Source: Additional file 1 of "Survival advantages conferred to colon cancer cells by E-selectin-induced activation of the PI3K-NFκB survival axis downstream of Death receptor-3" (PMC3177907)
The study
The authors examine how human HT29 colon carcinoma cells interact with E-selectin, an adhesion receptor on endothelial cells, and test what death receptor-3 (DR3) on the cancer cells contributes to adhesion, signalling and survival.

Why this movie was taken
It is the control for an antibody-blocking experiment under flow. A layer of human umbilical vein endothelial cells (HUVEC) on a gelatin-coated slide was treated with IL-1β (20 ng/ml, 4 h) to induce E-selectin, then placed in a laminar flow chamber at a shear stress of 1 dyne/cm². Live HT29 cells, loaded with Calcein AM (green fluorescence in live cells), were incubated for 30 min with an irrelevant control antibody (MOPC21) and then introduced into the medium circulating over the HUVEC. Only the HT29 cells were labelled. Single panel, fluorescence microscope, ×20 magnification. No clock or scale bar is visible in the supplied frames; the frame interval, total duration and flow direction are not stated.

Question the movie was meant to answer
How do HT29 cells given the control antibody behave as they pass over the E-selectin-expressing endothelial layer, and do any attach to it?

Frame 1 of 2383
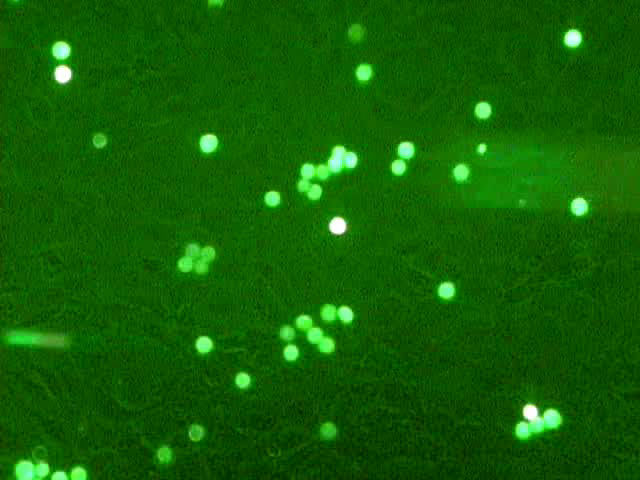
The system models the step at which a blood-borne colon carcinoma cell is caught by inflamed endothelium. IL-1β drives HUVEC to make E-selectin and display it on their surface. In other work, its lectin domain binds sialylated, fucosylated glycans, including those carried by HT29 glycoproteins, through bonds that form and break quickly, so a cell can be tethered, roll or stop against the drag of flow. DR3 is the candidate ligand under test here. MOPC21 should leave it unblocked, so this run sets the baseline for capture.

Adhesion already seems to be under way. Several dozen HT29 cells appear as sharp, round bodies, so they moved little during the exposure and are probably held on the endothelium, whose unlabelled layer shows as faint texture. Two cells or groups are instead smeared into parallel streaks, as expected for cells carried freely by the stream; the broader, hazier one probably passes above the focal plane. One frame cannot separate firm arrest from slow rolling. The held cells remain spherical, with no sign of spreading, and retain calcein to differing degrees, which may reflect loading, focus or membrane integrity. Many sit in clusters, either because they arrived as aggregates or because bound cells helped capture later ones.

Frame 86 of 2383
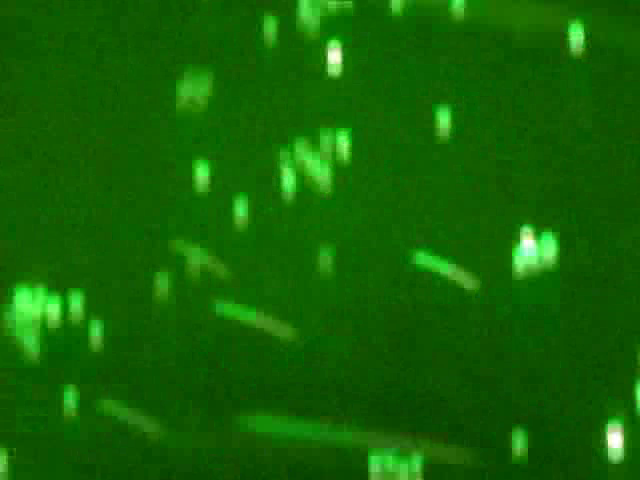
The bound HT29 cells are arrested rather than rolling: nearly every one keeps its place and neighbours until the field moves, while others stream past as streaks. A cell with bonds merely forming and breaking would creep downstream, so these are probably held by enough simultaneous bonds to resist the drag, though E-selectin's share cannot be read from this control alone.

The stream itself pulses. Passing cells are long streaks most of the time but appear short or nearly round about every 12 frames, so smear length reports the phase of the flow as well as a cell's height above the endothelium. The nearly unsmeared cell beside the lower central cluster appears in one of these slack moments and is soon gone, so it was probably a free cell seen while the flow was weak, not a failed tether. I see no new lasting capture before the field moves.

The current vertical smearing is stage movement, not detachment: bound cells shift together with their clusters intact, and more adherent cells enter view. The tilted streaks combine this movement with flow, probably right to left.

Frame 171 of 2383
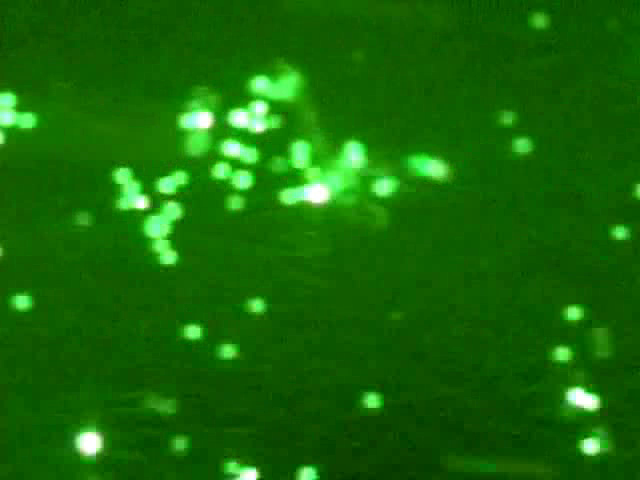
Arrested HT29 cells continue to resist the stream across a wider stretch of endothelium. The crowded patch now in view was brought in by stage movement, not formed by a burst of new captures. Bound groups keep their internal spacing through the moves, and their cells stay round. When the field is still, passing cells streak along one common axis, supporting stage movement as the source of the earlier tilt.

Adhesion is patchy: scattered single cells lie near a patch of dozens. Its hazy core, with a faint strand, looks multilayered, so some cells probably adhere to each other rather than directly to HUVEC. A preformed aggregate, a spot rich in E-selectin or capture by already bound cells could each produce this.

One slightly elongated cell appears beside the clump and is then gone; another now lies farther out. Contact with the clump could have slowed them, but the regular slackening of the stream would shorten their smears just as well, and neither shows lasting capture.

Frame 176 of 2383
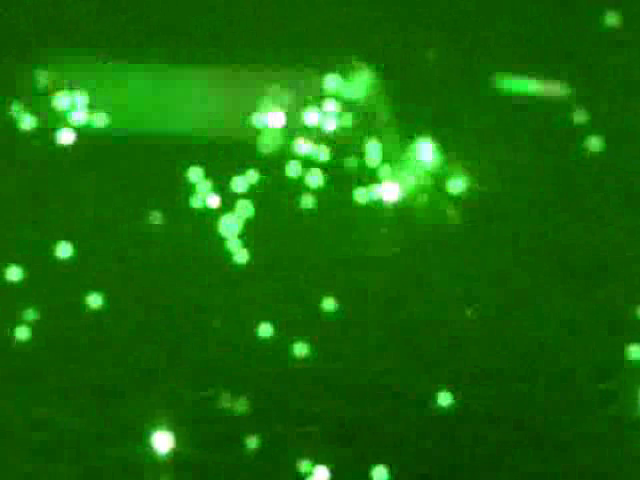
The endothelial hold continues to outlast the drag on the HT29 cells. The field slides sideways over the monolayer, but bound singles and clusters shift together with their spacing intact, while free cells cross as streaks. The extra cells beyond the patch came into view with this slide, not through new capture.

The broad, hazy streak over the patch is probably a cell or aggregate well above the focal plane, carried past too high to form bonds. The narrower, sharper streak lies nearer the focal plane and blurs over a shorter path, as expected in slower flow near the wall.

The elongated cell just outside the clump has gone. At the clump's nearby edge, one bound cell now looks brighter and rounder. If flow runs right to left, the passing cell may have lodged there against already arrested cells. I did not see it attach, however, and a focus change could look the same.

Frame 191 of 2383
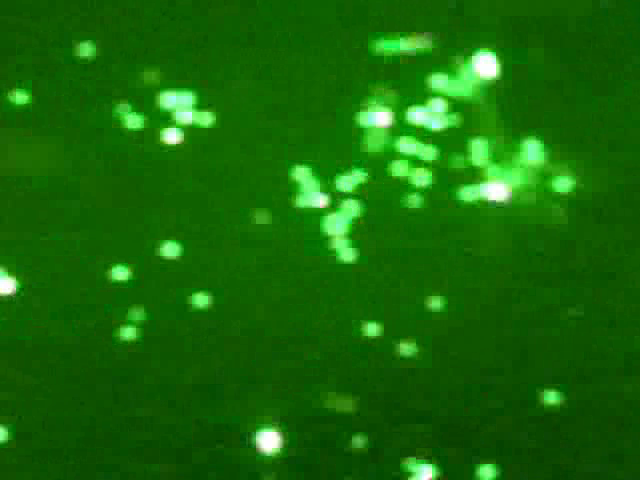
The endothelium keeps its hold on the arrested HT29 cells while more cells stream over it. While the field is nearly still, no bound cell creeps, rolls or leaves its group. The later sideways jump is stage movement, since singles and clusters shift together and extra cells enter from one side.

A very bright, round HT29 cell now sits on the hazy outer part of the patch, where no such cell was visible just before. This is the best candidate so far for a new capture, probably against already arrested cells, since it lies on the heap rather than beside bare monolayer. Its position is seen only once and during stage movement, so a slow passing cell or brief tether remains possible.

The cell I suggested had lodged at the patch edge has quickly lost its brightness, so that was more likely a cell passing over. Another bright cell or pair, only slightly smeared, arrives beside scattered bound cells, but the field shift carries that site out of view before its fate is clear.

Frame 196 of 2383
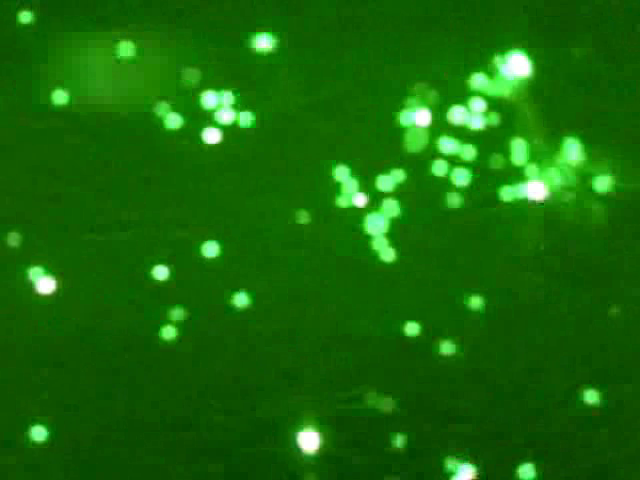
The very bright HT29 cell on the outer part of the patch is still held back by the heap, but it is not firmly arrested. After allowing for the shared sideways slide of the field, it has moved by roughly half a cell width relative to its neighbours, in the likely downstream direction. Free cells cover far more ground, so this is slow translocation, probably rolling or dragging over bound cells. My earlier idea of a capture should therefore be softened to a slow interaction whose outcome is open. Whether E-selectin or contacts between cancer cells slow it cannot be told here.

Its neighbours keep their spacing and round shape, so the arrested population still resists the stream. The streaking cell near the patch has gone, and a bright, barely smeared cell now lies beyond it along the same path. The haze nearby, probably a cell high above the monolayer and out of reach of E-selectin, is also compact at this moment. The whole stream has therefore probably slackened, as it does about every 12 frames, and the barely smeared cell need not be held by anything.

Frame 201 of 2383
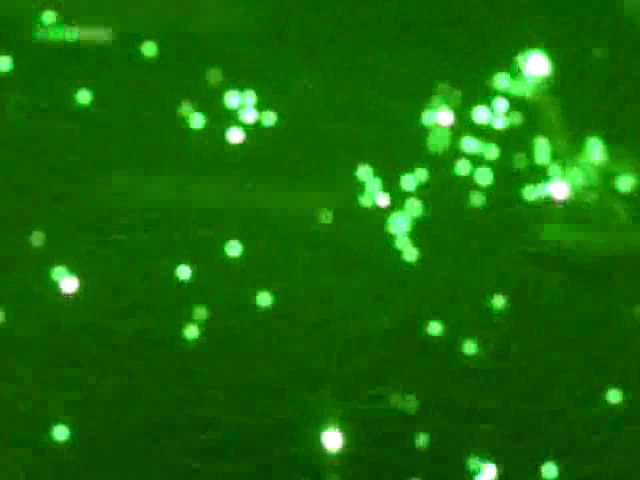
The very bright HT29 cell on the heap is still held back without being fully arrested, and it may be slowing. Relative to its bound neighbours it slips about a fifth of a cell width in the same, probably downstream, direction, less than over the previous interval. Shrinking steps would fit contacts accumulating as it drags or rolls over bound cells, but saturation blurs its edge, so deceleration remains tentative.

The barely smeared cell beyond the patch has left its position without attaching. The streak farther along its path could be the same cell carried on as the flow picked up again, although its identity cannot be followed. Its height above the endothelium is unknown, so its escape says little about how often contact leads to capture.

The other bound singles and clusters shift together as the stage slides, and their cells stay round. An equally bright single cell away from the heap keeps pace with them, so it is arrested on its own, probably directly on HUVEC. New faint, broad streaks mark cells carried past, probably above the focal plane.

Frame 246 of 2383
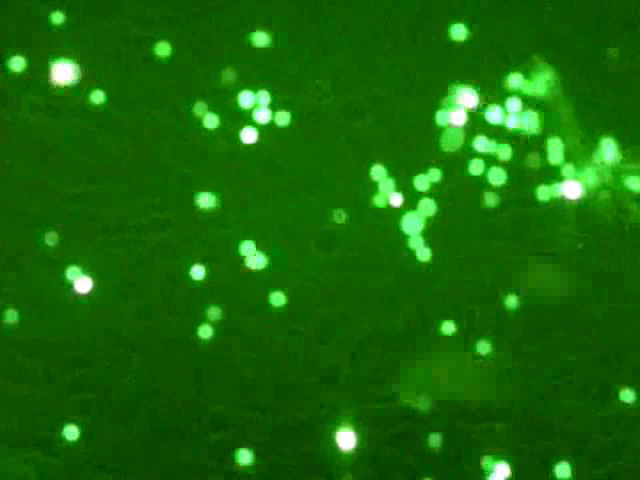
The very bright HT29 cell lost its hold on the heap, so its slow drag was a temporary interaction, not the start of arrest. It crept very little for several frames, then shifted by more than a cell diameter downstream across the heap and was gone four frames later, while its bound neighbours remained. An equally bright streak then appeared away from the heap on the inferred downstream side; this is probably the released cell. A second very bright cell later met the same side of the heap and was gone by the next view, so the heap can delay passing cells without keeping them.

Several round, barely smeared HT29 cells now appear together, some over open endothelium and some beside bound groups. This is a slack moment of a pulsing stream, not a burst of capture: passing cells become compact about every 12 frames in this interval, and even the out-of-focus ones high above the monolayer do so, although E-selectin cannot reach them. A pulsing circulation pump would explain it. Attachment must therefore be judged by persistence across pulses.

The previously arrested singles and clusters keep their spacing, including the isolated bright cell, so their bonds outlast these fluctuations in drag.

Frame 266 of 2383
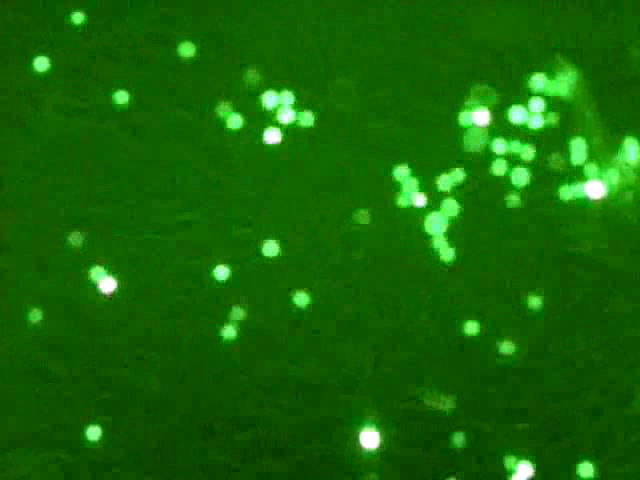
The apparent wave of HT29 captures was one slack phase of the pulsing stream: none of the newcomers attached. As the stream picks up again they become streaks displaced to the left by similar distances, which strengthens the earlier guess that flow runs right to left. Cells that had looked stopped over open endothelium leave, and so do those beside or on bound cells, including the very bright one on the heap and the partner of a bound single. A second set of barely smeared cells appears about 12 frames later, after a long streak, then clears in the same way.

Each slack phase lasts only a few frames, so it gives these cells little extra contact time, and some may be too high to reach E-selectin. Their escape is therefore weak evidence about how easily touching cells are caught.

The resident singles and clusters, by contrast, survive the renewed flow with their spacing intact; their shared shift is stage movement. Arrest persists here, but this interval adds no clear new capture.

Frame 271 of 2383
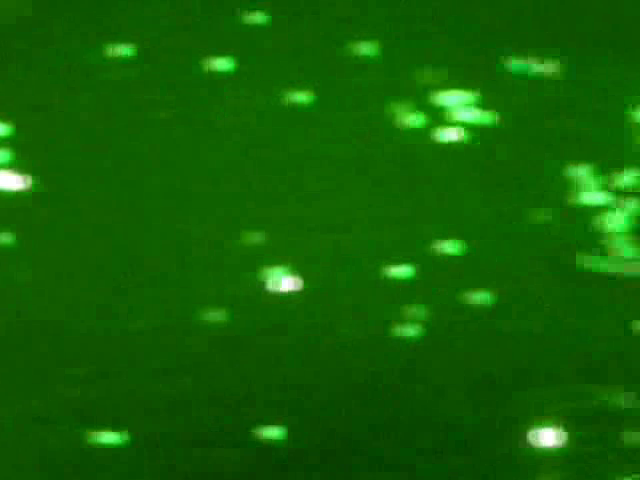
The endothelium keeps its arrested HT29 cells through this interval, with no evidence of new capture or loss among those that can be followed. Singles, pairs and the small central cluster all shift together as the stage moves, so their shared smearing is not rolling. The heap slides out of view rather than breaking up, and the cells entering on the opposite side were probably already there.

A few free cells still pass, including two longer streaks, one of them along the edge of a bound cluster, with no sign of attachment.

One faint, elongated body that could have been mistaken for a streak keeps pace with the residents, so it is probably held too, perhaps dimly loaded or damaged. Many residents here are well-separated singles, so cell-to-cell support is not required for arrest; each probably has enough bonds to HUVEC to resist the drag alone. These bonds need not all be E-selectin.

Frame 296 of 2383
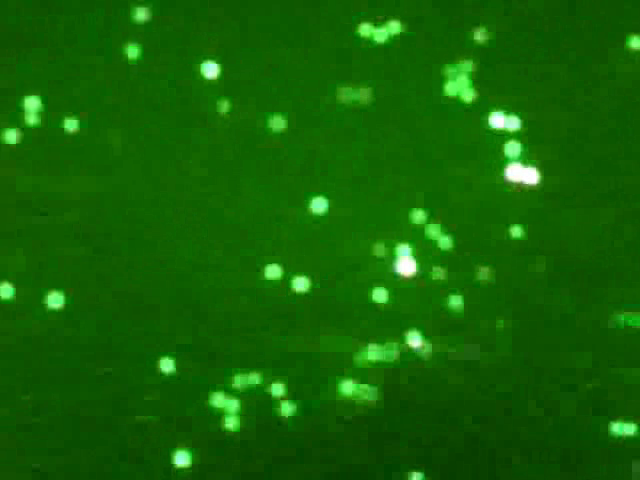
Resident HT29 cells stay firmly held while the stage slides along the monolayer and then slows. The bright column of pairs and singles can be followed into the centre of the view with its spacing intact, and its cells resolve from smears into spheres as the slide slows. The richer population now visible was therefore mostly already bound, not newly caught, and shows no spreading.

Mid-slide, several sharp, round cells appeared beside smeared residents, one just touching a resident below the column, then disappeared. Sharpness then means not following the monolayer: these were probably free cells drifting upstream-to-downstream against the image shift. A lull could contribute, but none stayed. Broad hazy cells also passed, probably above E-selectin's reach.

The column lies across the inferred flow axis, whereas capture by bound cells typically builds strings downstream. That weakly favours local differences in the endothelium, perhaps E-selectin-rich cells or borders, although the unlabelled HUVEC cannot confirm this.

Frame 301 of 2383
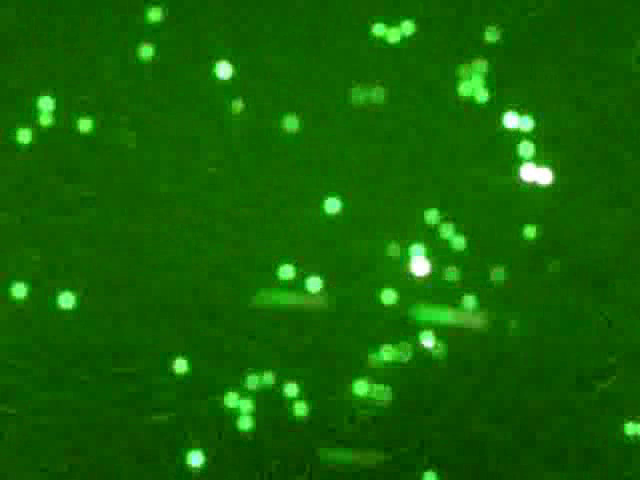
The endothelium holds nearly all its HT29 cells fixed, but one is probably rolling or being dragged. The stage slides slowly, carrying singles, pairs and clusters together, yet the single cell just below the very bright pair near the centre lags them by roughly a third of its diameter. Its lag points downstream, assuming right-to-left flow, while similar singles nearby keep pace. A free cell would travel several cell widths in this time, so bonds forming and breaking with HUVEC are the likely brake. E-selectin could support such rolling, but this run cannot assign it, and one short step does not predict arrest or release.

Three cells now stream past as streaks, two close beside residents, and none is captured. Their long smears set the free-flow speed against which the slow cell stands out.

The faint elongated body in the small cluster below shifts with its neighbours, so it is probably bound too.

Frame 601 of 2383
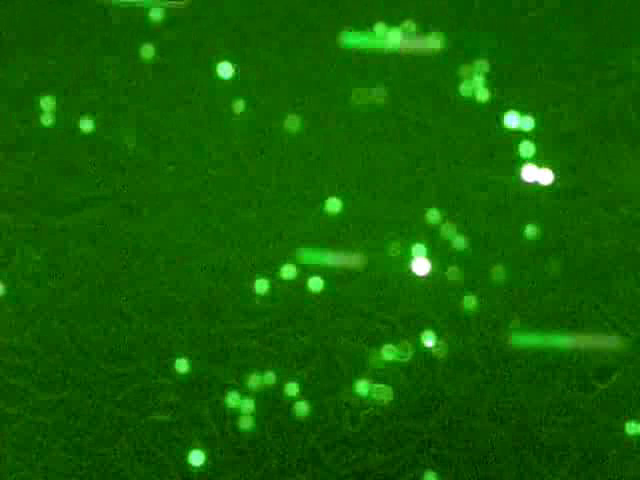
With the stage almost still, HT29 adhesion splits into two states: most cells are arrested, while at least five translocate slowly downstream, probably by rolling. The slow single from my last note continues toward the left, travelling about seven cell diameters while its neighbours hold position. It advances quickly at first, nearly pauses beside a resident of the central pair, then creeps past. Another cell near the top moves about three diameters, and three at the left edge drift outward at unequal rates; two leave view and one reaches the border.

This directly supports right-to-left flow and shows that my early view of bound cells as essentially all arrested was too broad. Two rhythms shape the uneven motion. Within each pulse of the stream, about every 12 frames, rollers step forward while the flow is strong and almost stop when it slackens, so part of the stop-and-go simply follows the drag. The pause beside the resident lasts several pulses, so it needs another brake: a larger number of short-lived bonds, denser local ligand or contact with the resident. HT29 cells do roll on immobilised E-selectin in other work (PMC2822933), but rotation is not resolved and the bonds are not identified here.

Free cells come in bursts throughout, streaking past without any clear new capture. Clusters stay intact, so rolling need not lead to arrest within this interval.

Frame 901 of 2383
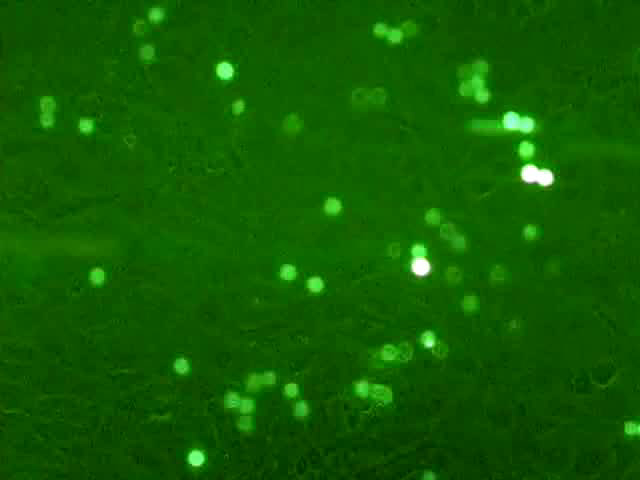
Arrest and rolling remain distinct states in the HT29 cells. Every resident single and cluster holds its place, while two cells translocate right to left in stop-and-go fashion. The cell that had crept past the central pair advances about one and a half diameters, then breaks loose and covers more than three diameters within about four frames. It is caught again before it can escape and rolls on three to four times faster than before the leap. A dim, ring-like cell near the top edges around the underside of a resident trio, then leaps about 14 diameters in roughly 16 frames; one view catches it in mid-flight. It stops against another resident near the upper left and works its way slowly between two residents there.

Both leaps fall in the strong phase of the pulsing stream, so each cell probably lost its last few bonds when drag peaked and then re-formed them downstream. The first is caught over open HUVEC, where no cancer cell can brake it, so endothelial bonds, plausibly E-selectin, are the likely cause. The second is caught against a resident, so contact between cancer cells may have stopped it.

Other free cells pass without clear lasting capture, some close to bound groups. Several dim residents now look more ring-like as endothelial texture sharpens, so refocusing explains this better than calcein loss.

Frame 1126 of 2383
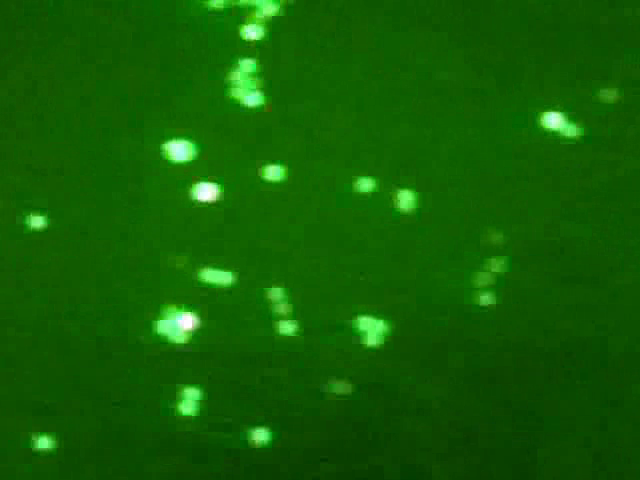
HT29 cells again show two fates: arrest in most, and brief or prolonged rolling in a few. The dim ring-like cell leaves the two residents near the upper left and moves downstream in shrinking steps, from about 1.5 cell diameters to less than half a diameter per equal interval. It is slowest over open HUVEC, away from other cancer cells, so residents are not needed to brake it. It probably gained bonds to the endothelium, plausibly through E-selectin, though it had not stopped when last seen. The other rolling cell breaks loose: after creeping for many frames it is next seen as a smeared body about four diameters downstream on the same line, and then it is gone. It therefore left the endothelium after a long roll, in the strong phase of the pulse, without ever arresting.

Free cells stream across bound groups without lodging, and residents stay put until the stage moves. In the newly viewed region, a bright pair, a dim chain and a compact cluster shift together with their spacing intact, so these are already bound cells rather than new captures. One elongated body keeps pace with them too, so it is probably a touching pair or a single deformed cell, held in place.

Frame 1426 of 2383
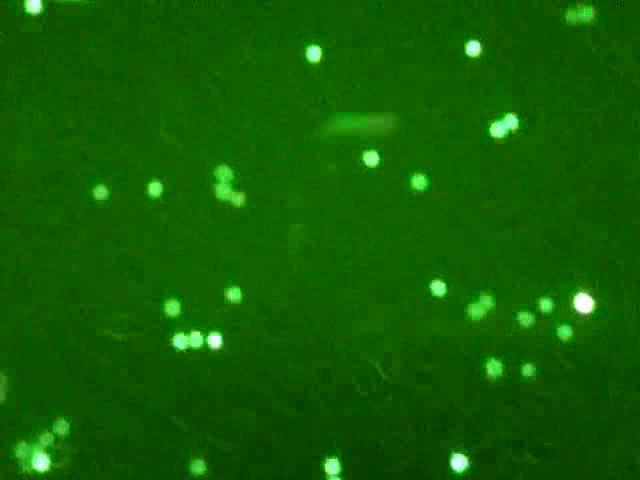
Firm arrest dominates wherever HT29 cells can be followed, but several cells roll in the first part of this interval. As the stage tours the monolayer, most singles, pairs and clusters shift together with their spacing kept, so the changing population reflects new territory, not detachment or capture. The elongated body from my last note also keeps pace with its neighbours until it leaves view; it never resolves into two cells, so a touching pair and one deformed cell both remain possible.

At least half a dozen singles, bright and dim, lag steadily downstream by about one to two and a half diameters while nearby clusters keep their place. One bright roller catches up with another single until they touch; the leading one then moves off downstream and the follower stays behind. Another rolls away from the foot of a bound group toward a cell ahead of it, so its motion does not depend on contact with its neighbours. This is continuous creep rather than free transport, as expected for bonds that form and break on HUVEC. In the last part of the interval no cell shows a convincing lag, though short viewing times would miss very slow rolling.

Free cells keep crossing. One streak runs through a loose group, then is gone, leaving all its residents in place. The residents remain round, so arrest still shows no sign of spreading.

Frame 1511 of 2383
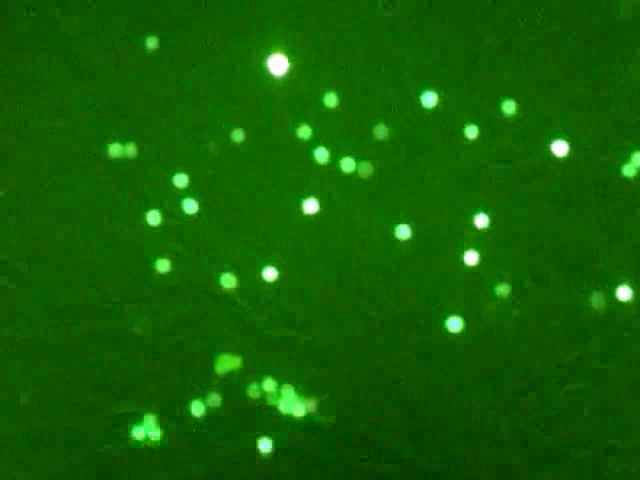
The endothelium now gives its best evidence yet of catching new HT29 cells from the stream, twice. The clearer case is the lower of the two bright singles close together, right of centre. When this area came into view its spot was empty. A bright, barely smeared cell then appeared about six diameters upstream, reached the spot within about four frames and stayed, some two diameters from the resident above it. It slips nearly one more diameter downstream, most of it in the first few frames, and then almost stops. It was first seen in a slack phase of the pulsing flow, when drag is low, and it held as the stream picked up again, which a cell merely passing would not do.

Earlier, a bright streak upstream of a gap between two residents is followed by a bright cell in that gap. This cell stays through two further slack phases, lagging about one diameter in shrinking steps before the stage carries it out of view.

Both captures therefore begin with rapid braking and end in slow creep, as expected if bonds accumulate after the first contact. Neither cell touches a bound one, which favours direct endothelial bonds, plausibly E-selectin. Firm arrest is unproven in both.

Singles, pairs and the lower clusters otherwise shift together with the stage and stay round, so the denser population is mostly new territory.

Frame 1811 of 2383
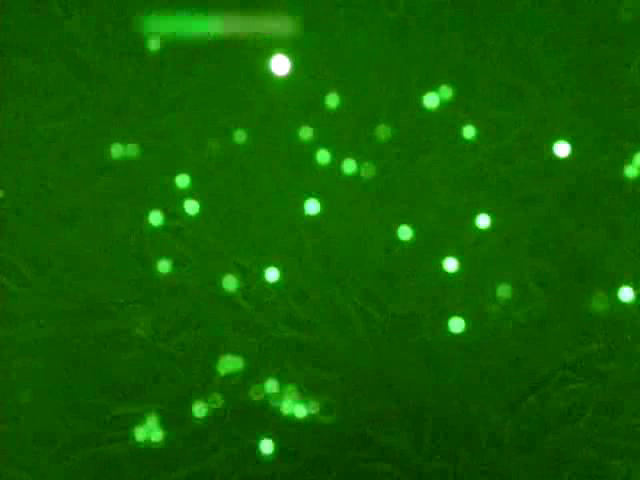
Rolling on HUVEC is clear again now that the stage is almost still. The newly caught HT29 cell slides about 1.3 diameters right to left, at a slow pace that increases slightly, so it is a rolling capture and not yet arrested. A dimmer cell, which I had counted among the residents, covers nearly four diameters unevenly, then reaches a bright resident and slows at its side. A third slips only about a third of a diameter.

The two faster rollers also drift sideways in opposite directions, whereas free cells streak straight along the flow. Uneven E-selectin density or endothelial relief could steer them; near the end, the resident probably deflects the dimmer one. Their slow travel fits bonds that form and break, although rotation and bond identity remain unseen.

Most others hold position without spreading. Several nearly unsmeared newcomers appear early, probably during another lull, but none stays; long streaks follow. This interval adds no clear lasting capture.

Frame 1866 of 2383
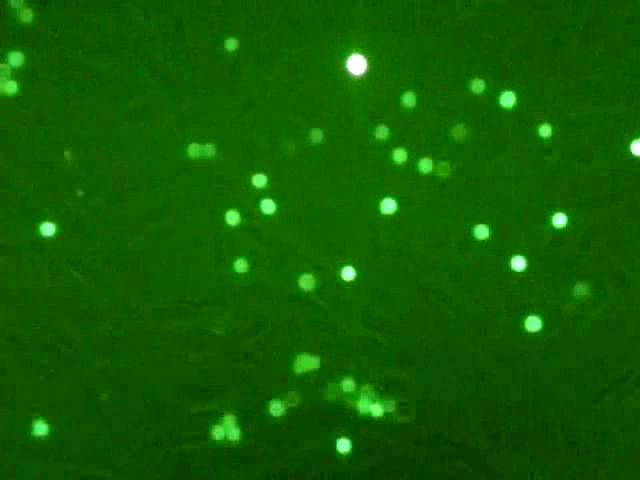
The dimmer HT29 roller escapes the resident that had slowed it, then is quickly braked again. It hangs beside the resident, edges around its flank, then jumps about 2.3 diameters right to left and almost stops over open HUVEC. The resident was probably an obstacle or weak contact. The second brake has no cancer cell beside it, so it favours new endothelial bonds, plausibly E-selectin, re-forming before the stream could carry the cell off. A free cell streaks along nearly the same path while the roller is already downstream, so that passer did not dislodge it.

The captured cell rolls on, about half a diameter in small, fairly even steps. The two modes suggest steady bond turnover in one cell and obstruction followed by brief release in the other.

The other residents that can be followed keep their spacing and round shape. The singles and group entering downstream came in with the stage slide, and I see no new capture.

